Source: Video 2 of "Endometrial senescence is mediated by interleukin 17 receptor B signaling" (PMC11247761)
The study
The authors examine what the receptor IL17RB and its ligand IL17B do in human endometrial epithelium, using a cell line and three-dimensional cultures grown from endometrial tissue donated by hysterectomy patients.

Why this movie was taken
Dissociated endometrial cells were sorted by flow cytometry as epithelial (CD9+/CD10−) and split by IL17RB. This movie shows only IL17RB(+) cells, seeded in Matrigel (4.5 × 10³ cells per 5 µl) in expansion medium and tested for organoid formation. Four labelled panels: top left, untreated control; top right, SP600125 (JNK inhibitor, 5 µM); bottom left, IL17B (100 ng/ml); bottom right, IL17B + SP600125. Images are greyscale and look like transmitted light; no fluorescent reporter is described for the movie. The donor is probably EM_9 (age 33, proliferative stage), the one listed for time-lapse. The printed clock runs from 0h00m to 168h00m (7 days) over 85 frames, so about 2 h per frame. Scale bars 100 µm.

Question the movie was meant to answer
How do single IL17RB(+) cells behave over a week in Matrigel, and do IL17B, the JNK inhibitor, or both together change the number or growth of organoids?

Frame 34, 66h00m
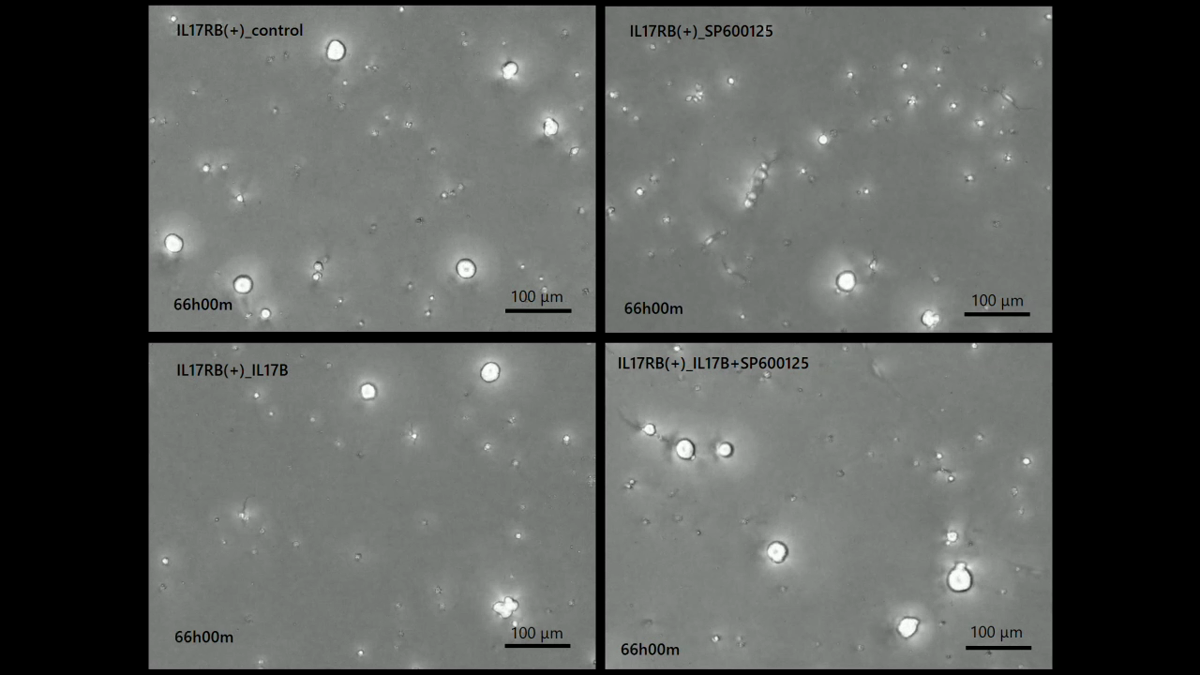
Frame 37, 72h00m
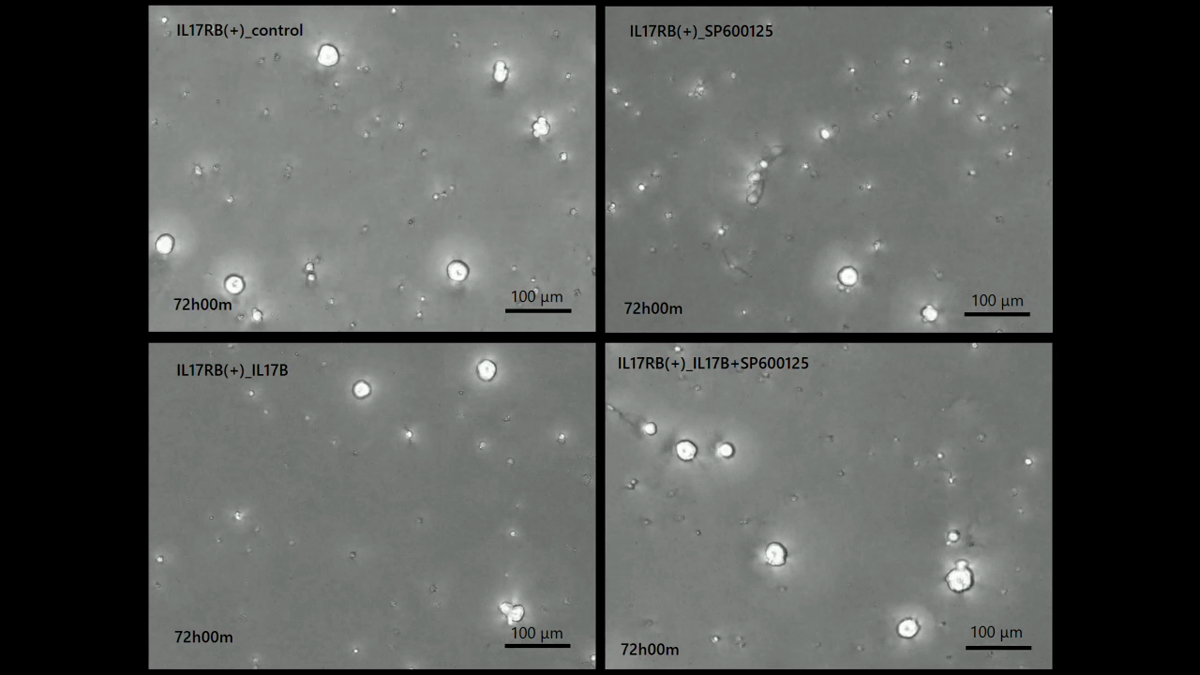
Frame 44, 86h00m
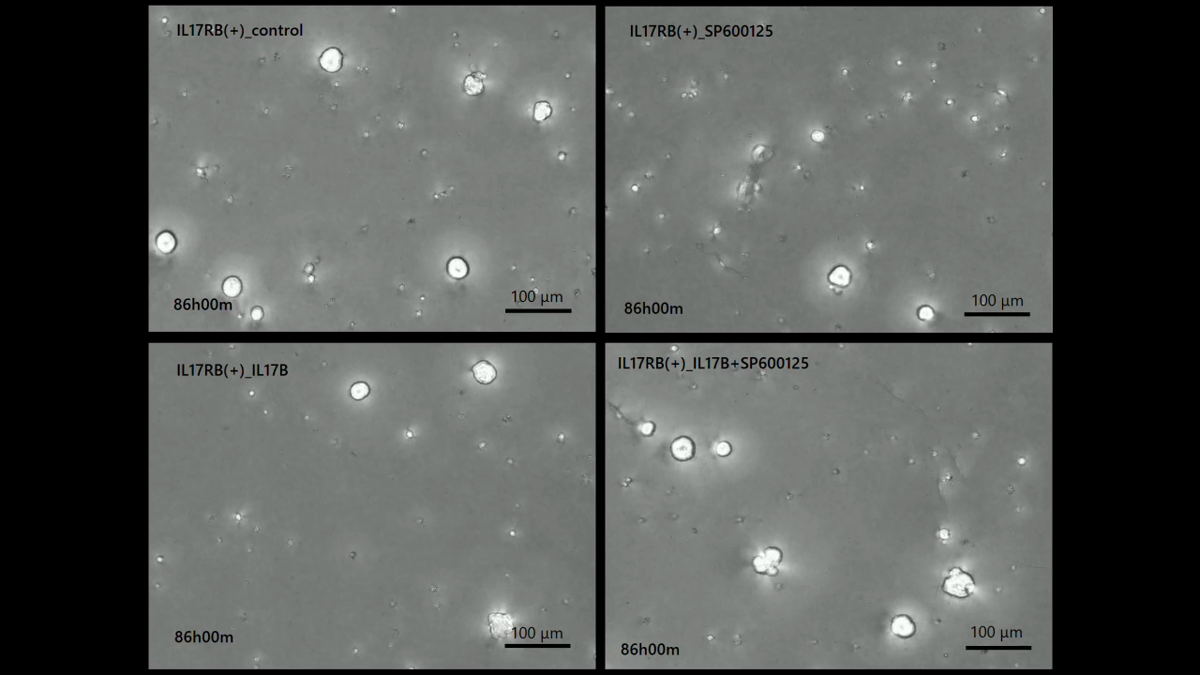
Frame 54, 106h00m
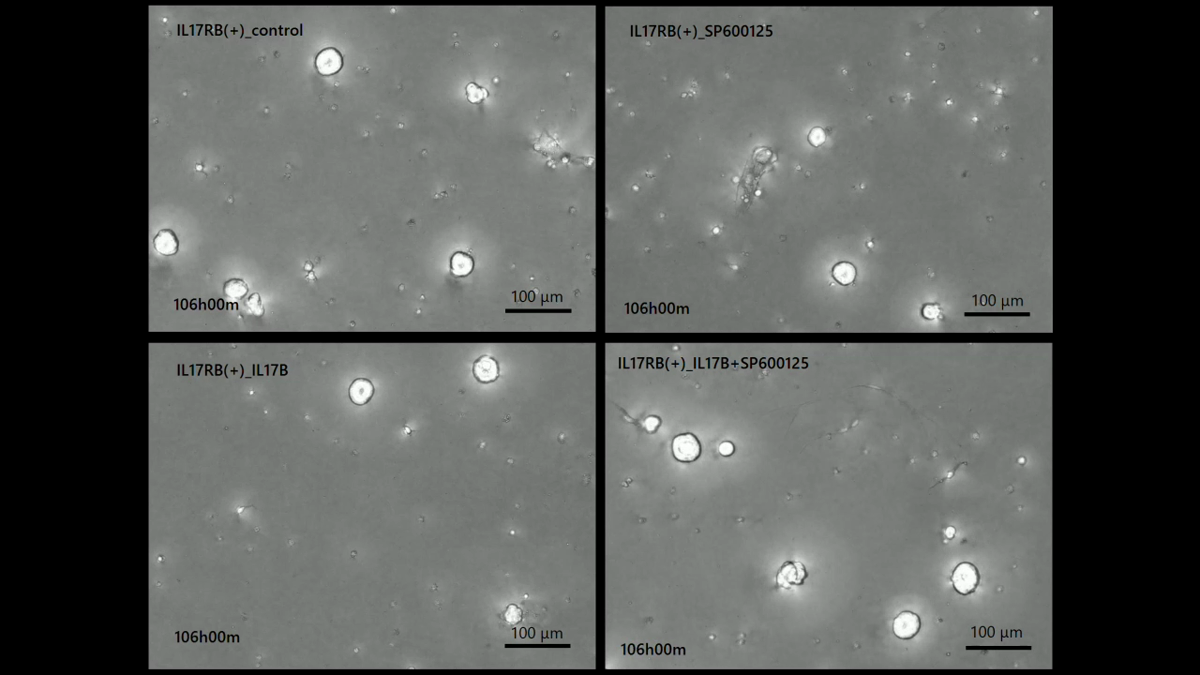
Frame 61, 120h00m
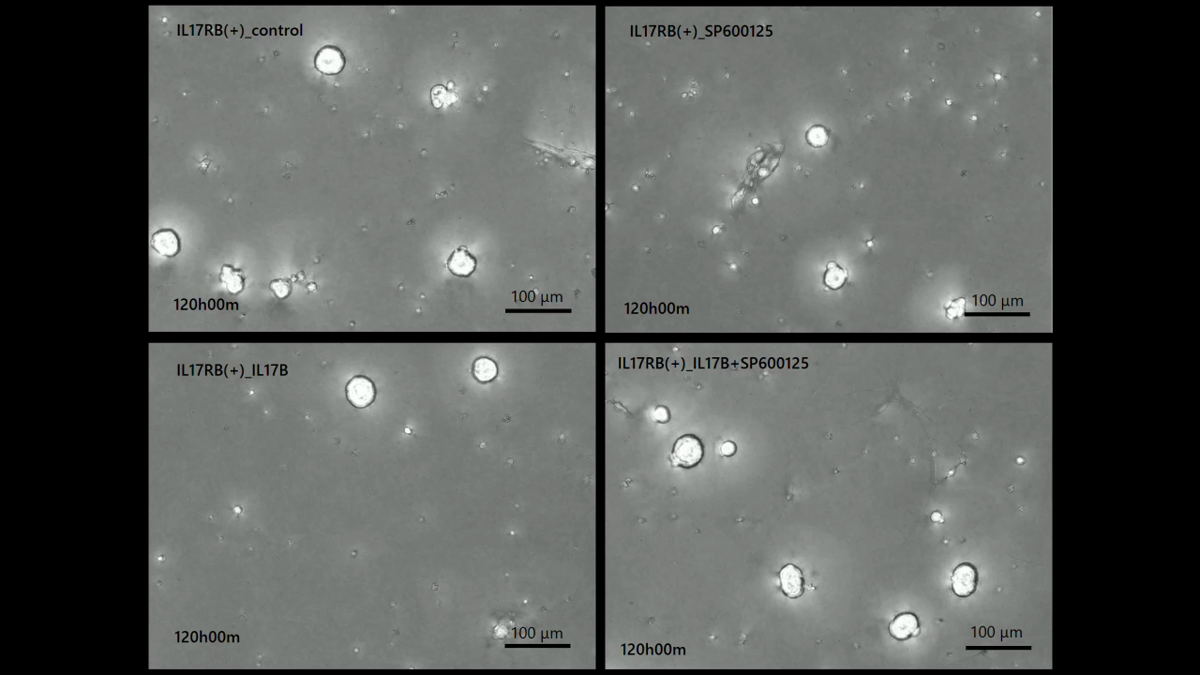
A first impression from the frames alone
Multicellular founders repeatedly switch between compact and lobed states instead of settling into spheres. Seen: founders turn grape-like or trefoil within about 2-4 h, redraw into smooth bodies over a few hours, and often repeat this (control right-hand founder open at 96-100 h, closed at 102-106 h, trefoil at 110 h, compact again by 114 h). Some move tens of micrometres while lobed. It occurs with and without IL17B and with SP600125. Inference: a tissue-scale switch in cadherin contact and cortical tension that lets cells rearrange or migrate as a group before polarity is fixed. The changes are too fast to be growth, and recompaction argues against simple death. Mitotic rounding, blebbing or failed lumen opening could contribute.

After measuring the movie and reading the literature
Young endometrial organoids open, crawl, then round up
Many small clusters grown from single endometrial cells change over hours from smooth balls to bunched, lobed shapes and back, and move further while lobed, whether or not they carry the receptor the paper studies; this is most likely ordinary organoid movement, in a medium that contains a drug weakening cell contraction.

What would settle the mechanism is missing: no cadherin, actin, death or lumen marker, and no well without a ROCK inhibitor. What can be settled is the shape change. In this movie 12 of 18 tracked founders opened into lobed shapes and later rounded up; requiring each state to last two successive frames, and dropping possible merges, leaves 6 of 18. The combined-treatment central founder goes lobed, round, lobed, round, lobed between about 78 and 168 h; the upper-right control founder and, more mildly, the lower SP600125 founder also cycle. Lobed clusters travel further: 13.4 against 2.4 um in 6 h, in 10 of 10 paired tracks. Steady spheres in the same fields gave no openings at this threshold, although lower and higher thresholds gave some false ones.

Corrections are needed. The quoted control example combines two neighbours. One opens at 90-96 h and never recloses, spreading into a spindle-like sheet; the other is the trefoil and remains lobed after 114 h. Others fragment or release pieces, so recompaction does not exclude cell loss. Nor is cycling shown in all four conditions: IL17B alone gives 0 of 3.

Receptor-negative cells do the same, 25 of 45 loosely and 11 of 45 strictly. Across both movies IL17B-alone wells cycle less (3 of 13 against 34 of 50), a post hoc result from one field each that counts against full treatment-independence but does not establish an IL17B effect.

The likeliest reading is ordinary motile remodelling of small epithelial clusters, with shedding contributing. The expansion medium contains 10 uM Y-27632. Weakened contractility could explain loose outlines, but that is inference; drug withdrawal would be the informative test. The cadherin and tension switch, its timing before polarity, and two discrete states are undemonstrated. Longer lobed time goes with smaller final area here (rho -0.52, p=0.03) but not with growth rate, and not significantly in Video 3.

The paper's text, Fig 5 and Fig S1 report no shape dynamics. The nearest opened paper shows chicken gut organoids reshaping faster and losing roundness as they move, even in Y-27632. Related work shows pancreatic and biliary organoids migrating and oscillating, and Y-27632 disrupting round prostate spheroids. My few searches found no endometrial report. What remains is the repeated return to compact shape in human endometrial clusters: a new case of a known kind.

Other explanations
1. Cell shedding, death and partial break-up, with the rest rounding up: about 25% as main cause, clearly a contributor. For: small bodies beside opening founders; one control founder spreads into a sheet, one fragments, one IL17B founder releases a piece; longer lobed time goes with smaller final area here (Spearman -0.52, p=0.03), though not with growth rate (-0.37, p=0.13) nor in Video 3 (-0.17, p=0.27; growth -0.29, p=0.06). Against: several cycling founders keep enlarging. No death reporter.
2. Mitotic rounding of surface cells: about 7%. For: rounded bulging cells in growing clusters. Against: loose episodes last a median 6 h, and steady spheres grow most with fewest lobes. With many strict failures being single-frame events, short divisions may explain some openings.
3. Lumen collapse (size oscillation, PMC7903752): about 5%. Against: projected area mostly level or up at opening (ratios 0.69-1.59 at +75, a few falling).
4. Rotation, focus or segmentation: about 3% for the visible cycles, but it inflates automated counts.

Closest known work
Nearest: PMC6514079 (opened): chicken embryo intestinal organoids in Matrigel by time-lapse; about 10% migrate, movers reshape much faster and are often elongated, static ones are more spherical, and 10 uM Y-27632 did not abolish migration. Same: moving goes with irregular shape, Matrigel, same drug. Differs: chicken gut fragments, not sorted single human cells; no repeated lobed-compact return in the passages read. What is left as new is that return, seen in human endometrial clusters.
PMC7903752 (opened): pancreas and bile-duct cancer organoids migrate, rotate, fuse, bud and oscillate in size; differs in being lumen-driven.
PMC4014501 (opened): Y-27632 or blebbistatin made round prostate cancer spheroids irregular and invasive; no repeated recompaction in passages read.
PMC13482367 (opened): APC-mutant organoids irregular, motile, poorly proliferating; genotype-driven.

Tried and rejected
Stage or focus artefact as the whole story: drift measured, same-field spheres stay round. IL17RB-specific behaviour: lobed fraction p=0.22; strict 6 of 18 vs 11 of 45. Shared trigger near 72 h: openings spread over frames 28-85, at most 3 in one frame here and 5 in Video 3. Growth link as a general rule: fails in Video 3. Full treatment-independence: contradicted by IL17B-alone counts. Edge-based segmentation dropped because it missed visible lobes. A crop aimed at the lower right missed its target.

